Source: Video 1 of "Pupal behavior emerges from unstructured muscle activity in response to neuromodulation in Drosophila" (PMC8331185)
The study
The authors describe the behavior of the fruit fly pupa at pupal ecdysis, early in metamorphosis, when the animal moves inside its hardened case (the puparium). They image the animals through the cleared puparium, mostly with a calcium sensor in the muscles, and test what hormone-releasing neurons do.

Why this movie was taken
It is the overview of the whole behavior. One pupa is seen from the lateral side, in grayscale. The caption calls it bright-field and gives no genotype; the frames look more like fluorescence on a black, masked background, so the contrast is uncertain and no marker should be assumed. The thin white outline and the meaning of the bright spots are not explained. A phase label is printed at left; the caption mentions Phases 1-3, but the first frame reads Phase 0. The clock appears to be h:min:s and runs from 00:00:00 to 00:41:35. Playback is sped up to 50 fps. Scale bar 250 µm.

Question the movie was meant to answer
What body movements does the pupa make during ecdysis, where along the body, and do they differ between the labeled phases?

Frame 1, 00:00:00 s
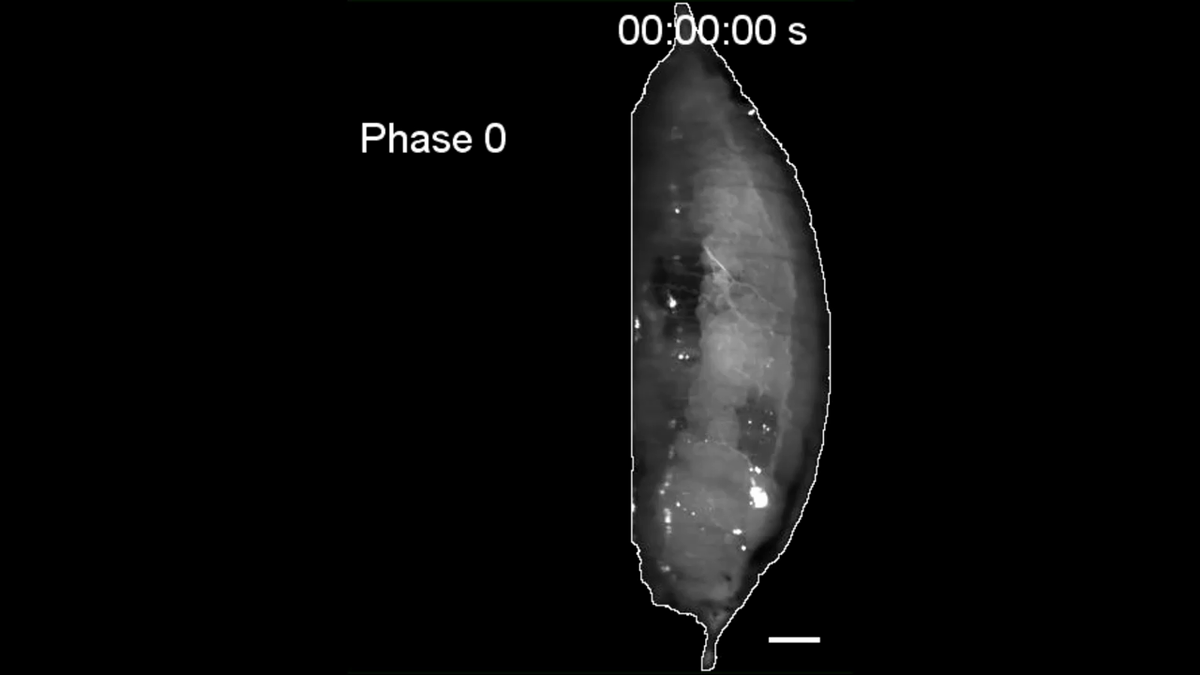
The system is a fruit fly pupa about to shed its larval cuticle inside the puparium, the hardened larval skin that encloses it. Its body-wall muscles, many of them kept from the larva, pull on the cuticle of each segment and squeeze the hemolymph, so a local contraction can move fluid and reshape distant parts. Motor circuits in the ventral nerve cord set which segments contract, and in what order. Earlier work shows that ecdysis-triggering hormone, released by Inka cells on the tracheae, acts on peptide-releasing neurons, including those making CCAP and bursicon, to start and advance the motor program. That program normally everts the head, extends the legs and wings, and frees the old cuticle. This movie asks which movements occur, where along the body, and whether they change with phase.

The pupa is labeled Phase 0, presumably the baseline before the ecdysis sequence. It probably lies head-up, with the posterior spiracles at the narrow lower stalk, and no everted head is evident. The body fills most of the case, though a dark gap separates it from the wall near the presumed tail. The fine branching lines at mid-body may be tracheae; the bright spots cannot be identified. One still cannot show whether any muscle is contracting.

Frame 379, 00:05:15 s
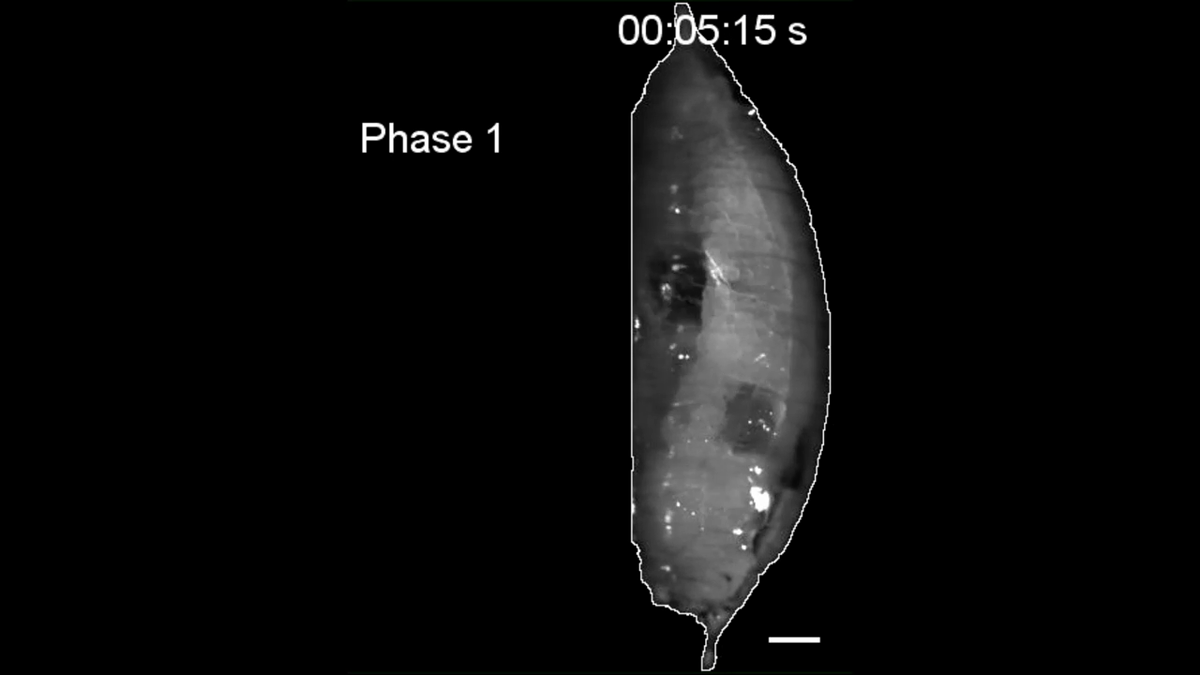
The pupa passes from Phase 0 into Phase 1, and its posterior body begins to deform more strongly. For about the first four minutes, its tissue boundaries mostly hold their positions, while the dark gap between body and case slowly creeps forward from the tail. Between 4:20 and 5:15 the change becomes abrupt: the gap breaks up, paler material now lies against the case near the tail, and the clear patch in the abdomen widens as its borders shift.

This fits posterior body-wall muscles contracting and displacing hemolymph and internal tissue, with gas or fluid in the gap redistributed around the body. In earlier work, ecdysis-triggering hormone replaces irregular activity with patterned abdominal contractions; that switch probably underlies this transition, but frames this widely spaced cannot show rhythm or the direction of a wave. The large bright mass near the tail barely moves, so it may be attached to the case or old cuticle. The head has not visibly everted.

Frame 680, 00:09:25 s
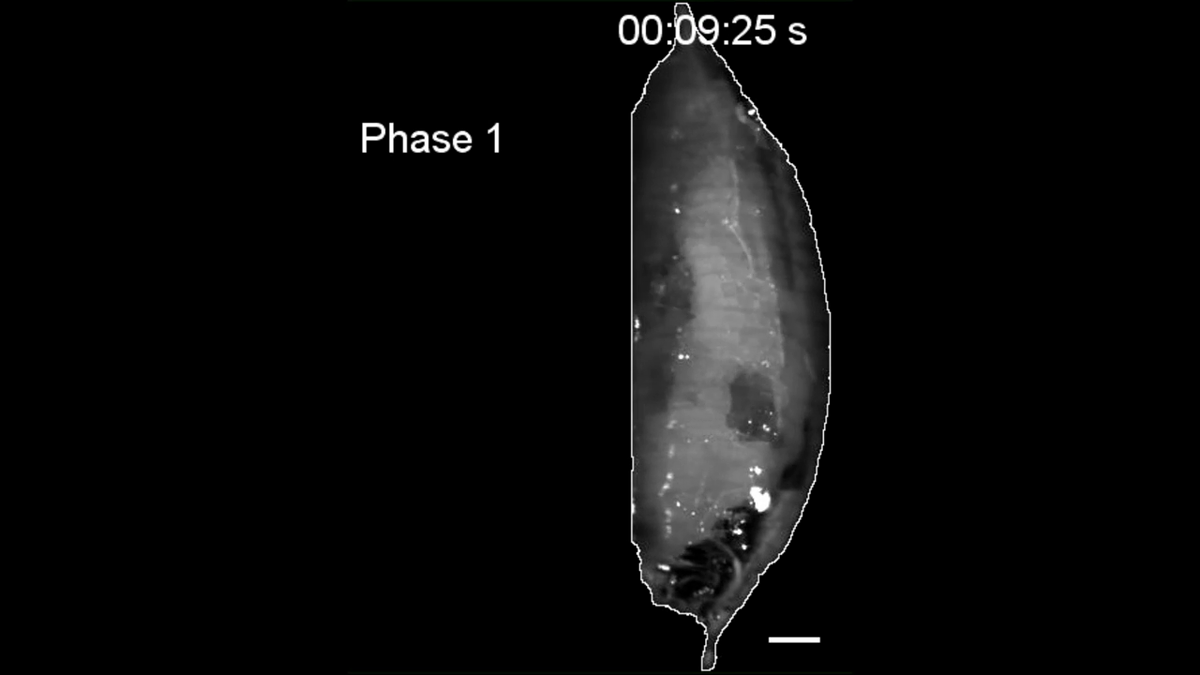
The pupa detaches its posterior end from the tail of its case. A slit opens at the tail at 5:35, narrows again by 5:55 and reopens at 6:05 before a lasting cavity forms by 6:45. These first reversible openings suggest repeated pulls before the abdomen stays lifted. The cavity then keeps growing, to roughly 0.1 mm² by 9:00. Posterior muscles probably shorten and lift the abdomen, pushing hemolymph forward, while gas collects behind. In other work, lifting of the abdomen tip with a posterior air pocket marks the start of Phase I (PMC5720592).

The large bright mass and several spots stay in place as tissue retreats past them, so they probably lie on the case or old cuticle. Curved strands in the cavity may be loosened cuticle or tracheal lining.

Farther forward, the dark mid-body patch fills in gradually from about 6:00, roughly in step with the cavity. It may be the abdominal air bubble, which is normally displaced in this phase (PMC5720592), though nothing marks it as gas. At 9:20 the body pulls off one side of the case along much of its length, and by 9:25 the gap lies beside the anterior body, probably a first rolling contraction. The head remains uneverted.

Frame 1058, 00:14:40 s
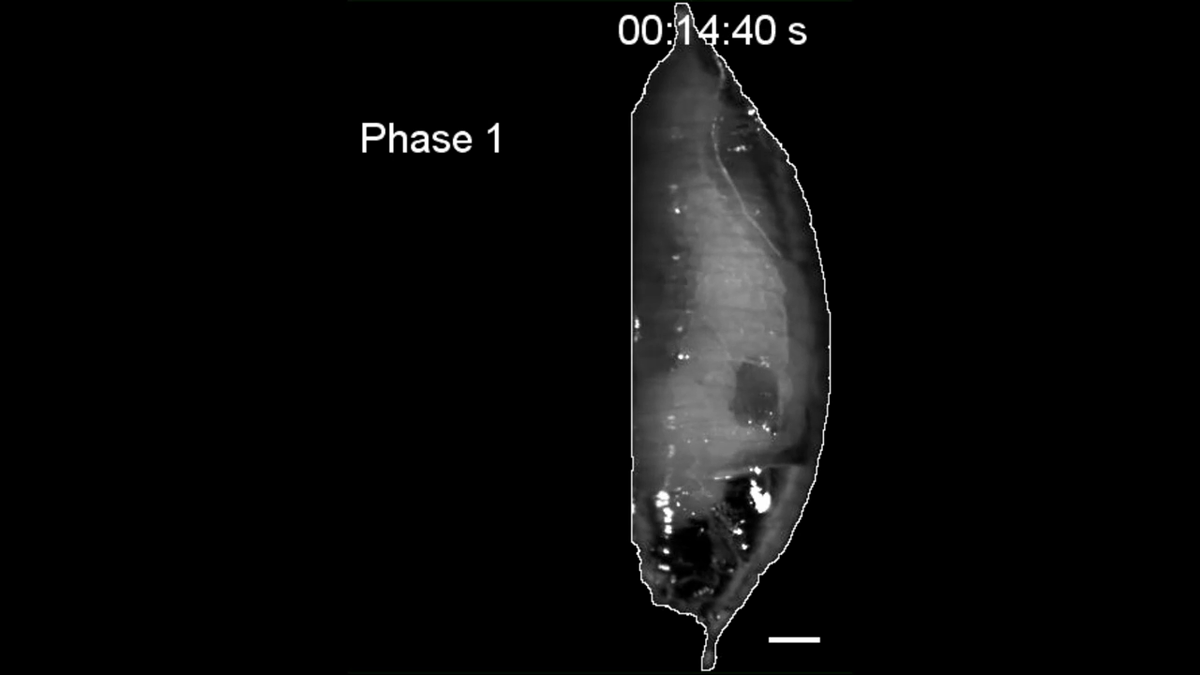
The pupa now rolls repeatedly while drawing its abdomen farther from the tail. At 11:10, 11:50, 12:30, 13:30 and 14:15 its body pulls off the same side of the case and presses back within about 10 s. In most of these events the gap opens beside the rear abdomen first and reaches the front half one image, 5 s, later. That order fits body-wall contraction running headward along one flank. In other work, Phase I rolling waves travel toward the head and alternate sides (PMC5720592); the far side is not visible here, so alternation is only a guess.

A space also opens beside the anterior body from 9:30 and widens, collapsing briefly with individual rolls and then reopening. It is bordered by a long, straight line that follows the body's margin, so the line may be a cuticle edge rather than the trachea suggested earlier. By 14:40 the abdominal clear patch has moved slightly headward past fixed spots, and the tail cavity has enlarged, so each roll probably leaves a little net withdrawal.

In earlier work, slow movements in this phase loosen the larval case from the animal inside. That may be happening here, though gas and fluid cannot be distinguished. The head remains uneverted.

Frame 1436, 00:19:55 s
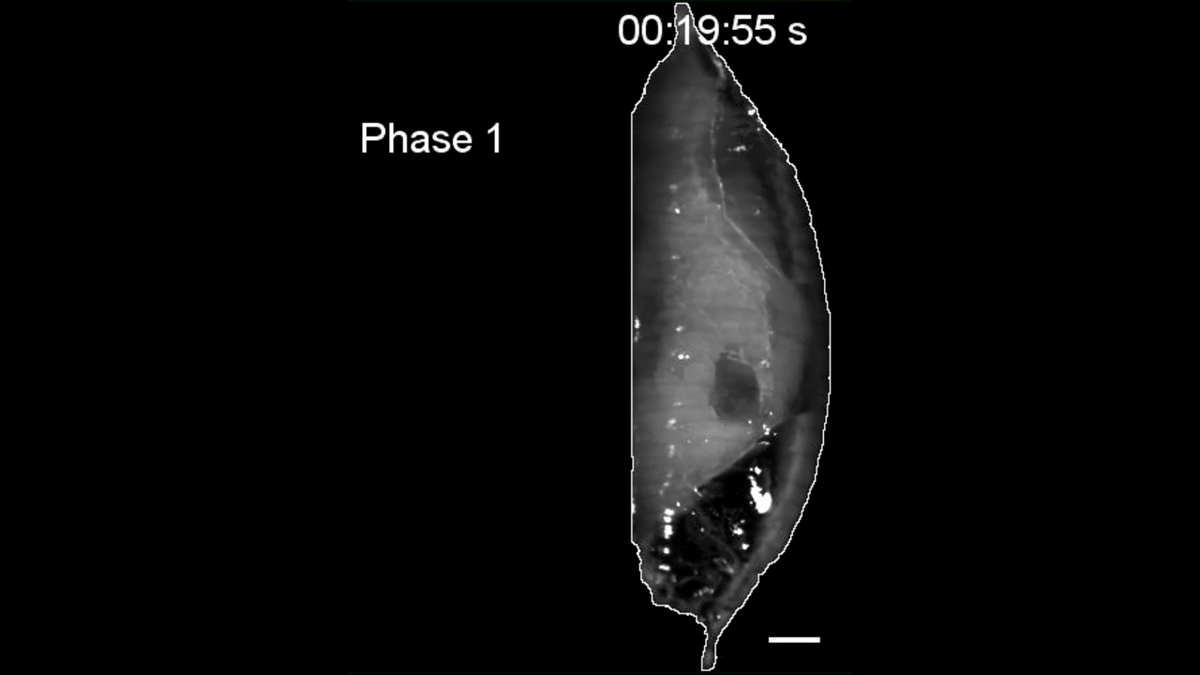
The pupa keeps rolling at a fairly regular pace, and its body settles farther from the tail and the anterior case. Rolls off the same side of the case begin at 15:30, 15:55, 16:45, 17:50, 18:50 and 19:40, about every 50 s on average. At 15:55 and 17:50 the gap starts beside the rear and reaches the front half within 5 to 10 s, again as a headward contraction wave would. Freed pre-ecdysis pupae contract about once a minute (PMC8716061), so the pace fits.

During a roll the abdomen narrows while its rear tissue extends back into the tail cavity, as at 15:35; afterwards the mid-body presses against the wall and the tail withdraws with a sharp oblique rear edge. Circumferential or one-sided body-wall contraction could narrow and lengthen the nearly constant-volume abdomen, and lengthwise shortening could then pull it forward. The dark tail cavity reaches about 0.16 mm² by 18:10 and then levels off, so net withdrawal has nearly stopped.

By 19:55 the clear patch has moved sideways, more than headward, past fixed spots, as a roll would carry it. The anterior space reaches farther back, and its bright border joins the body's margin at 15:35, supporting a cuticle edge. The head remains uneverted.

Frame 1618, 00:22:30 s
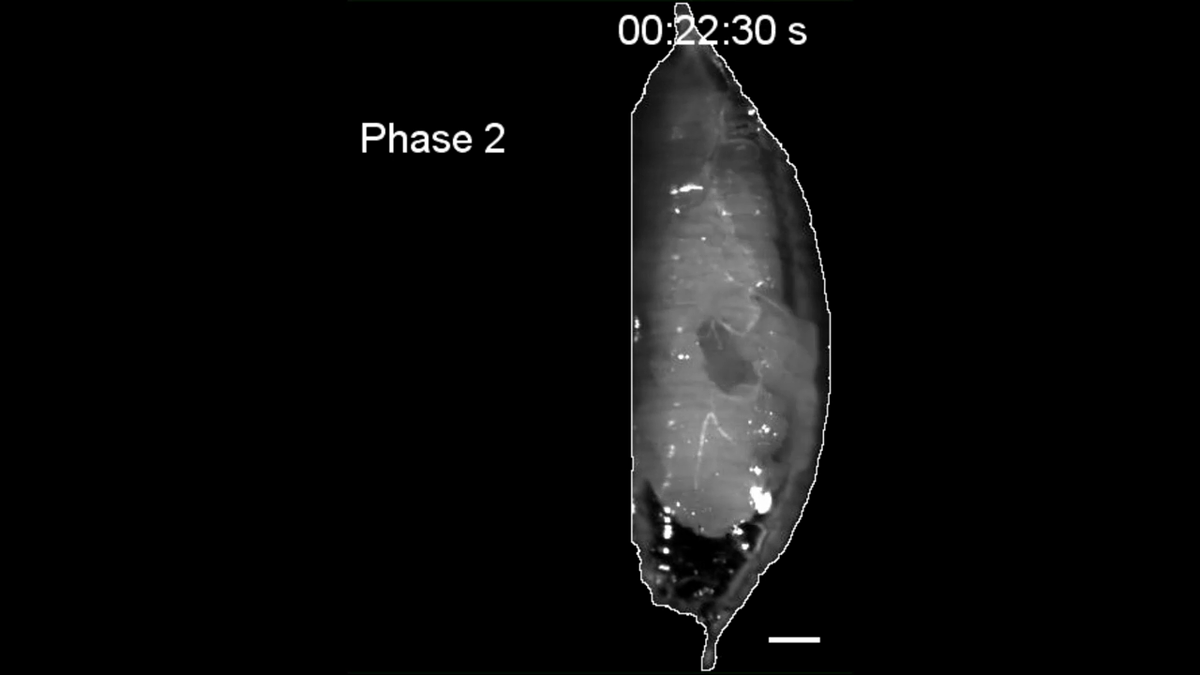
The pupa's one-sided rolling gives way to a large reshaping of the whole body as Phase 2 begins at 22:10. Rolls recur at 20:40 and 21:35, continuing the interval of nearly a minute; the first starts beside the rear and runs along the whole flank within 5 s, and the second lasts longer, to about 21:50. At 21:10 a different movement appears: the rear swells back toward the tail and the flank bulges, perhaps because muscles on the unseen side contract.

From 22:10 to 22:30 the rear becomes rounded and bulges back into the tail cavity, while the clear patch has tilted and shifted headward and anterior tissue fills much of the space beside it. Circumferential contraction could squeeze and lengthen the abdomen, driving hemolymph forward. In other work, neurons making CCAP and bursicon end Phase I and start Phase II swinging (PMC5720592), so that switch may be occurring, but nothing here reports neural activity and no head is recognizable.

Bent lines now in the abdomen may be slackened tracheae. The bright margin at 21:35 vanishes by 22:00, so it is probably not fixed to the case, and muscle activity cannot be inferred from it.

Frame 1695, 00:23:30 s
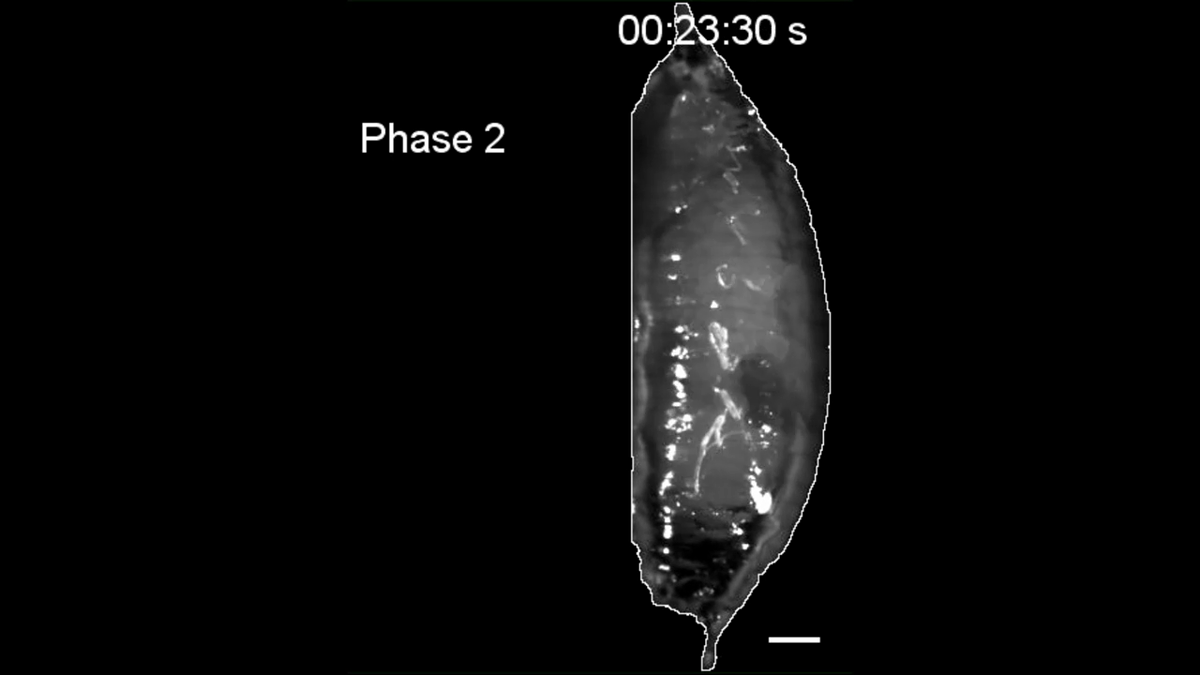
The pupa drives three squeezes in quick succession, 20 to 30 s apart, and after the second its front end separates from the case. Bright patches begin in the rear half at 22:35 and reach progressively farther headward to 22:50. They restart at the rear at 23:05 and extend forward at 23:10 and 23:15, then crowd the rear and mid-body again from 23:25. This order gives the first clear tail-to-head waves of Phase 2, probably successive segments contracting. The rear flattens and draws in during squeezes and bulges again at 23:20. Phase II swings normally alternate between left and right; one side view cannot show that.

The transient patches differ from the fixed spots. They could be light scattered by folding cuticle, or muscle calcium if a sensor is present.

At 23:20 a dark space opens at the anterior tip, with a curved strand across it that is probably detached old cuticle. Phase 2 is then 70 s old, and head eversion usually comes 1 to 2 min after this switch (PMC4581697), driven by headward contractions. This is therefore the expected moment, but no head outline is distinct. Bent, folded threads now run along the body, supporting buckled tracheae or their loosened linings.

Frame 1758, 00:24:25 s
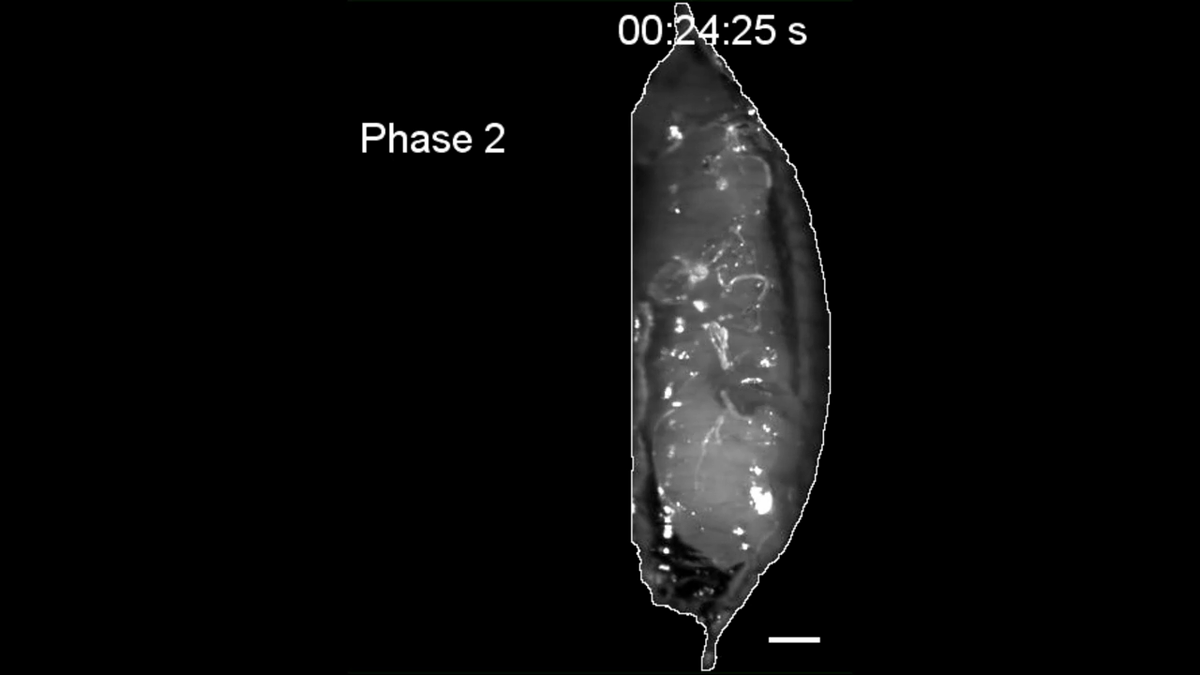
The pupa sends another squeeze from tail to head, and its front tissue then fills the tip of the case. The rear swells into the tail cavity at 23:50 while the anterior body shrinks from the case wall and a dark space remains at the tip. From 23:55 patches crowd the rear thread and the swelling runs headward, its edge advancing along one flank by about 0.9 mm in 10 s to reach the front by 24:05. By 24:15 to 24:25 smooth tissue fills the tip, the curved strand has moved tailward, and a bright-edged lobe stands at the anterior margin, while the rear refills. That is roughly 35 s per cycle.

Hemolymph forced forward could inflate and push out the head here, about 2 min after Phase 2 began and close to the expected time (PMC4581697). This is the strongest candidate so far for head eversion, with old cuticle slipping back. Swelling of the thorax beneath loose cuticle could look similar, and no head outline is distinct.

The forked abdominal thread stays in place but fades whenever tissue swells beneath it and brightens when tissue withdraws, as do many nearby patches. This suggests shed tracheal lining and old cuticle scattering light across a gap, which weakens the muscle-calcium reading.

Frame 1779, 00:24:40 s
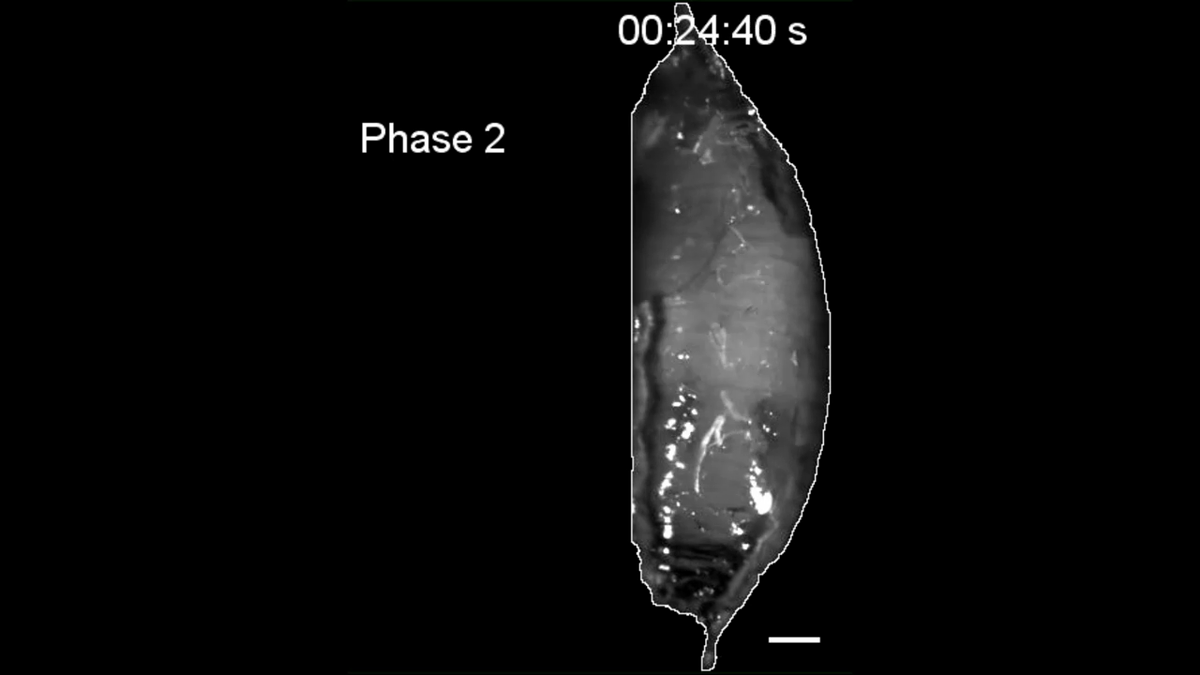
The pupa squeezes its rear half and drives soft tissue and hemolymph headward, continuing the roughly 35 s cycle. The swollen rear, set off by a waist at 24:25, shrinks and draws in from the tail by 24:35, while the mid-body expands and reaches the case wall by 24:40. The leading edge of this swelling advances along one flank by about 0.85 mm between 24:30 and 24:40, as expected of a contraction that starts near the tail and runs toward the head. The dark pocket beside the waist shifts slightly tailward meanwhile, perhaps because some fluid slips back past the constriction.

Between 24:35 and 24:40 the front tip also darkens and exposes loose strands. Smooth tissue filled that tip at 24:25, so front tissue is pulling back, perhaps also feeding the mid-body. The filling was therefore reversible, and completed head eversion is not established, although a head that has everted could still shift back and forth inside loose cuticle. No head outline has emerged.

The rear forked thread brightens as mid-body threads fade, again fitting shed linings seen across a changing gap.

